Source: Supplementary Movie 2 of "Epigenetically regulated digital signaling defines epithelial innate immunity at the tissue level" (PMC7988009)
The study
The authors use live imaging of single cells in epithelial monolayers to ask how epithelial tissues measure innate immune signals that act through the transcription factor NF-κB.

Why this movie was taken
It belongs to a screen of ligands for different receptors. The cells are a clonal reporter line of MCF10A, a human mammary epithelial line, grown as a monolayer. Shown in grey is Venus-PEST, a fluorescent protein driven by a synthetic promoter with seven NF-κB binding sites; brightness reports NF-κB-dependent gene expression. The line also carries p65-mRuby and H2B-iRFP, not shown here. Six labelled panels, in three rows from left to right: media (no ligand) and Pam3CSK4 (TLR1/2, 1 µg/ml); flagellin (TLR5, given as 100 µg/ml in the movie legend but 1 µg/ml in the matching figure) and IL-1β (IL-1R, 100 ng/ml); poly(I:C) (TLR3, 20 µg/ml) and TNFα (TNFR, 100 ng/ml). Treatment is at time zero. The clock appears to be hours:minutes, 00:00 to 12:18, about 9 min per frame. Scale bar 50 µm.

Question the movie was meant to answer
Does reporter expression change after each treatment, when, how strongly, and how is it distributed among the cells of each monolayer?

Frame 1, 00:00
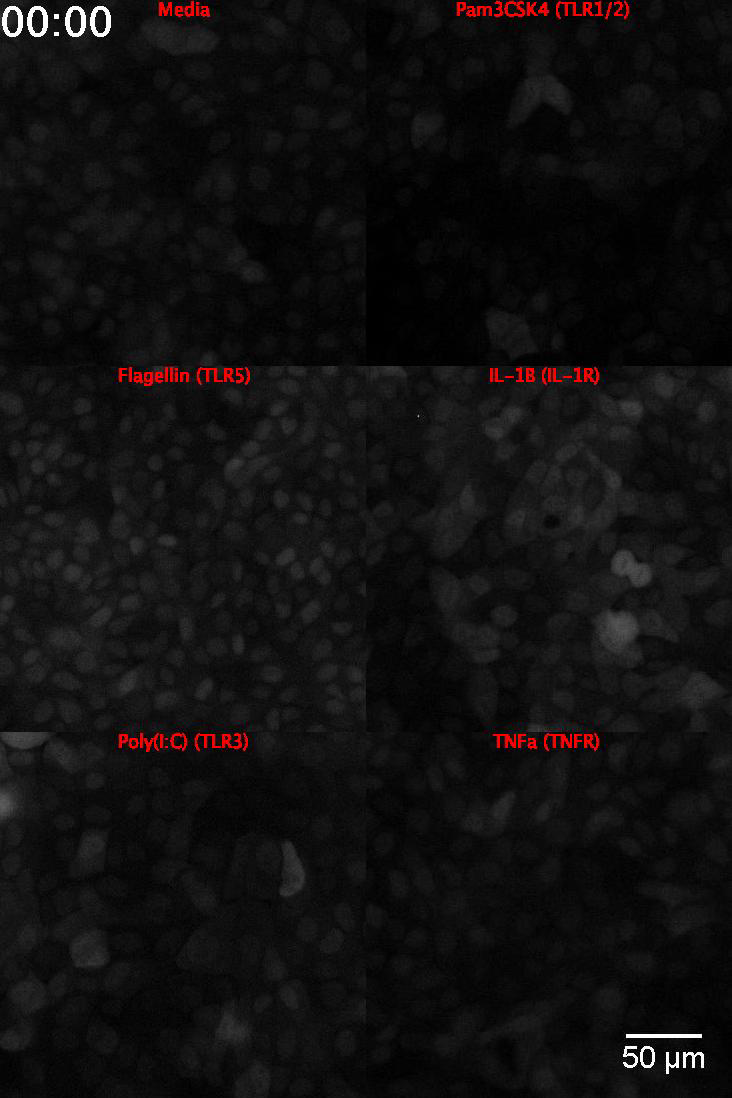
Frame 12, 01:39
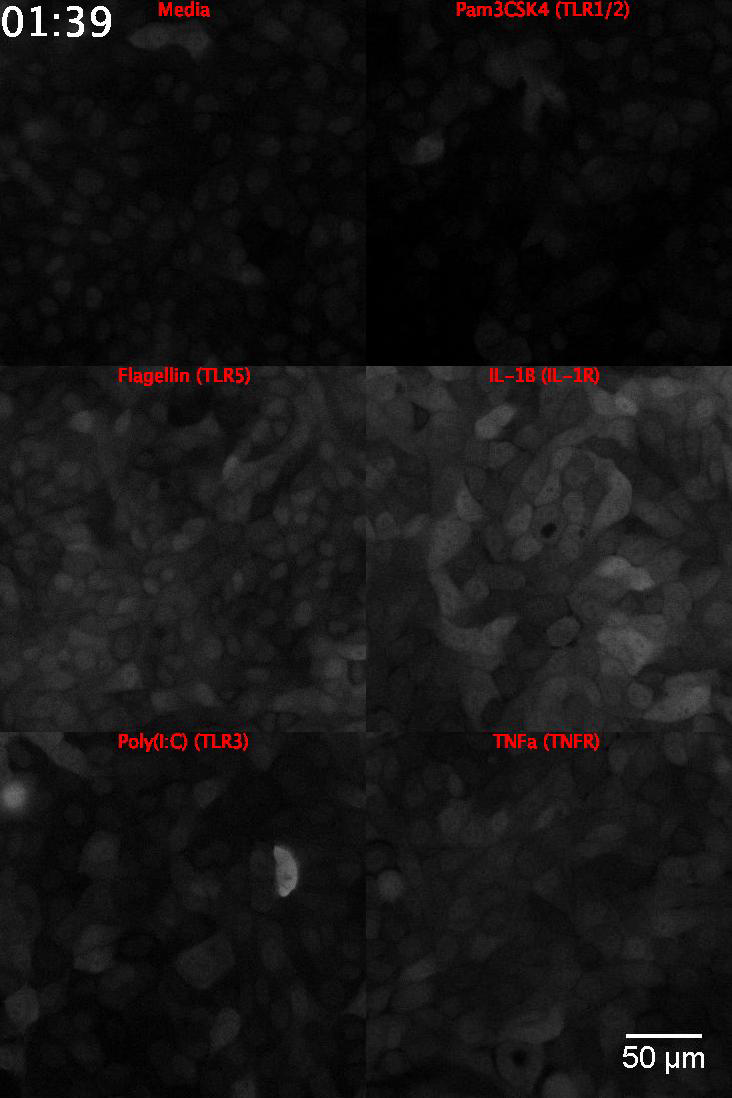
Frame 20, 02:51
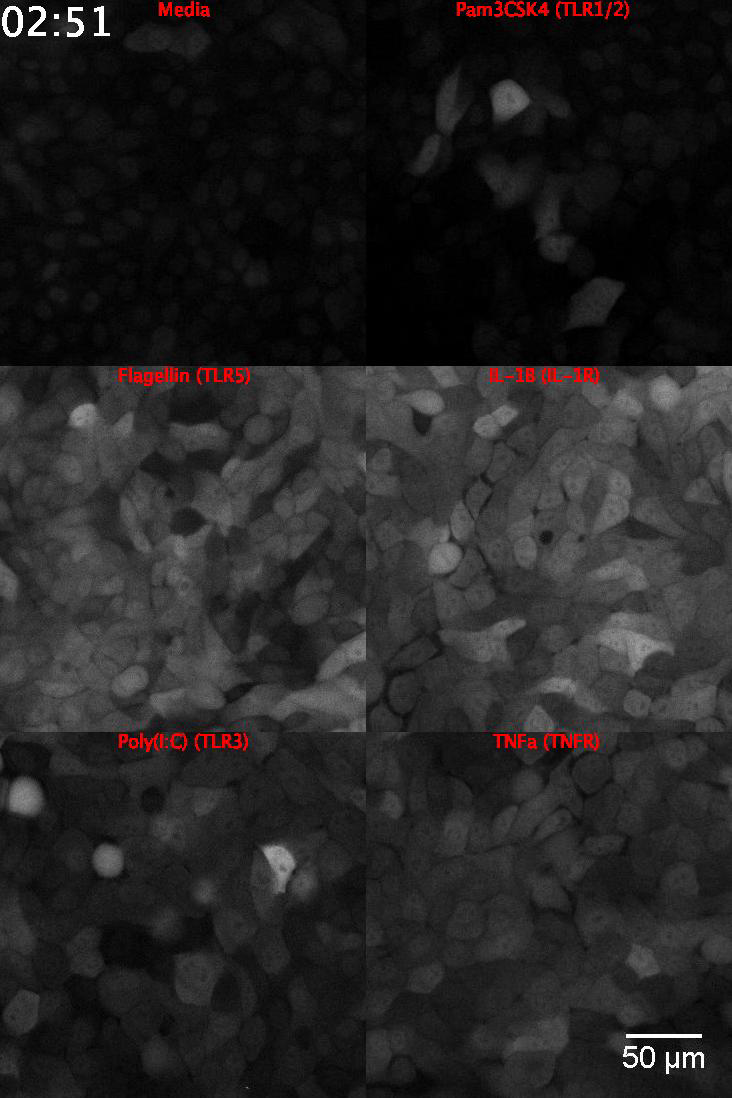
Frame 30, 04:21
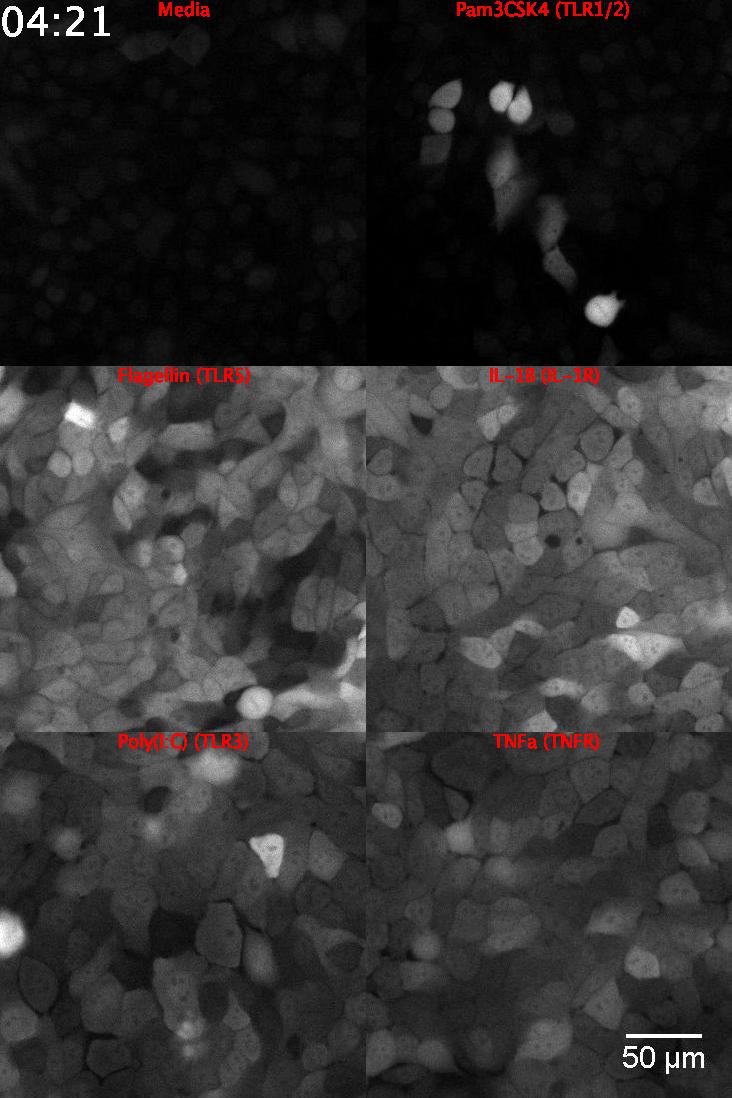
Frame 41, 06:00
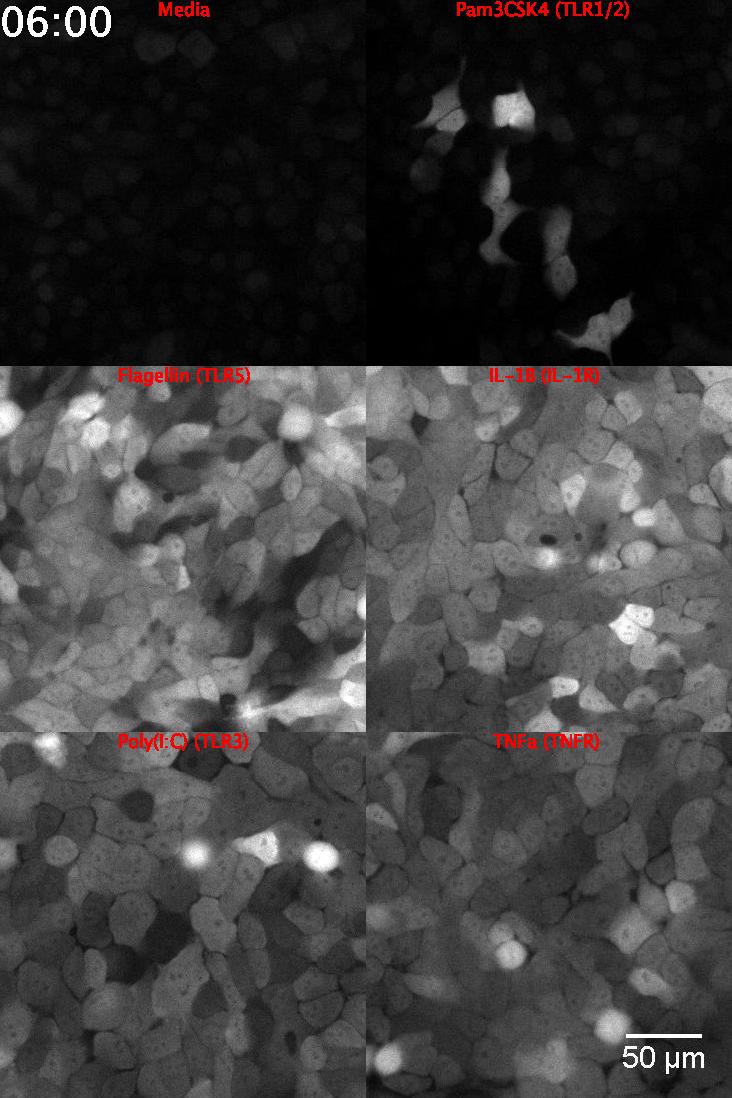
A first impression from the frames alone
Strong TLR1/2 responders switch on late and nearly together, although they use the MyD88 route. Seen: most Pam3CSK4 responders become obvious within a few frames of 02:06. IL-1β cells rise from about 00:50 and flagellin cells about 15 minutes later. Once on, the responders are not weak. Known: all three receptors can signal through MyD88 and can be engaged at the cell surface, so a shared pathway does not predict this delay. Inference: the lipopeptide may reach its receptor slowly, for example across junctions to a basolateral face; signalling may need internalisation; or an intermediate secreted signal may act on a few competent cells. At least one cell on the left of the group looks brighter already at 01:03-01:39, so the onset is not perfectly shared, and low starting levels could hide earlier rises.

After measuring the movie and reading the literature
Lipopeptide responders lag IL-1β cells modestly
In one field, six of six cells measured after a bacterial lipopeptide began making the reporter about 20 minutes later than typical IL-1β cells but only about one movie frame later than typical flagellin cells, and the paper's own traces show NF-κB entering the nucleus promptly, so a slow-access or relay mechanism is not needed.

What could not be tested comes first: this movie has no p65 channel, one field per ligand, and no second Pam3CSK4 movie. The cause of any delay is therefore open.

The first reader saw strong lipopeptide responders switch on late and together, and proposed slow access, internalisation or a relay signal. With brightening, most responders are already faintly visible at 1:30-1:39, before the obvious 2:06. Their panel is the darkest, and a small step shared by all panels at frame 10-11 sharpens the switch.

Six of seven responders could be timed. The seventh was bright from frame 1 and rounded up. Fitted onsets were 1:08-1:37, median 1:14; IL-1β gave 0:52, flagellin 1:05-1:08. Six of six were later than the IL-1β median. To allow for clustering and movement, I moved the same six tracks over the other panels: 0 of 64 IL-1β sets were as late, 7 of 64 flagellin sets were, and 31 of 32 poly(I:C) sets were. So the lag behind IL-1β, about 20 minutes, is real in this field. The lag behind flagellin is about one frame, in the same direction in 5 of 6 cells by fit and 6 of 6 by fractional rise. An imposed display floor adds only 2-5 minutes. Responders rise as steeply as the other sheets and are no more synchronous than they are.

The proposed mechanisms do not follow. Venus is a slow readout: in Movie 1 it starts climbing roughly 50 minutes after TNFα brings p65 into nuclei. In the paper's Fig. 1h, p65 in the five plotted Pam responders leaves baseline at addition and peaks about half an hour later; Venus follows about an hour after addition. Fixed responders are scored after 30 minutes, and forced TLR2 expression makes nearly all cells respond. This speaks strongly against a relay or a long barrier. It does not exclude 5-15 minutes at the receptor.

A residual is of a known kind: weak digital LPS input delays NF-κB and gene onset (PMC4608393). Yet Pam3CSK4 is fast in macrophages (PMC8184127), and the slopes here are not weak, so the weak-input reading is itself only inferred. Staggered wells are equally untested.

Verdict: a modest lag behind IL-1β, in six cells of one field; mechanism not supported. Deciding test: p65 entry per cell, Pam against IL-1β, in replicate wells.

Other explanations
(1) Slow access to a basolateral receptor. For: 6 of 6 cells later than IL-1β. Against: prompt p65 in Fig. 1h, nuclear p65 by 30 min, and forced TLR2 expression makes nearly all cells respond (Fig. 4b). A 5-15 min access lag is not excluded: about 0.1.
(2) Internalisation before signalling. For: reported for Pam3CSK4 in monocytes (abstract of PMC3861177). No test here; as cause of 10-20 min about 0.1.
(3) Secreted intermediate. Against: prompt p65; response tracks TLR2 mRNA and expression (Fig. 4d,b). About 0.02.
(4) Few receptors or weak input. For: weak digital LPS input delays onset (PMC4608393); flagellin p65 looks slightly later than IL-1β in Fig. 1e. Against: slopes not low. About 0.4.
(5) Staggered ligand addition or imaging between wells, or one-field chance. Untested; about 0.35. 
(6) Display floor. Explains the visual 2:06 estimate in part, but only 2-5 min of the fit.

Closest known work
Nearest: PMC7988009 (opened), same line and ligand; plots prompt p65 and later near-synchronous Venus in Pam responders. Left as new: only the measured offset from IL-1β, about 20 min, in one field. PMC4608393 (passages opened): digital NF-κB with weak-input onset delay carried into gene expression; same kind of delay, but LPS/TLR4 in mouse cells and a dose series. PMC8184127 (passages opened): in macrophages p65 activation speed is high for Pam3CSK4 and LPS, intermediate for TNF, low for poly(I:C); so Pam is not intrinsically slow there; the epithelial TNF-before-Pam order differs. PMC3861177 (opened, but the keyword passages held no kinetics; endosomal claim from its abstract) and PMC2943923 (abstract only): Pam3CSK4 from endosomes in monocytic cells; no matching onset comparison seen.

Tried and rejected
Quadratic-onset fits (unstable; many hit the 0:18 bound; on them Pam minus flagellin was not significant, p=0.07). Whole-panel mean for Pam (diluted). R3 as an early responder. Repeated or frozen frames (0-3% of blocks unchanged). Saturation (at most 0.4% of pixels). Display clipping as full cause. Grouping or movement of the six ROIs as full cause of the IL-1β lag (0 of 64 sets). My earlier wording that the flagellin lag was 'barely' there: softened, since 5-6 of 6 cells are later than its median. A hidden 50 min baseline in Movie 2: judged unlikely, because the TNFα Venus lag then would be near zero. Searches for an epithelial Pam/flagellin/IL-1β onset comparison found none.

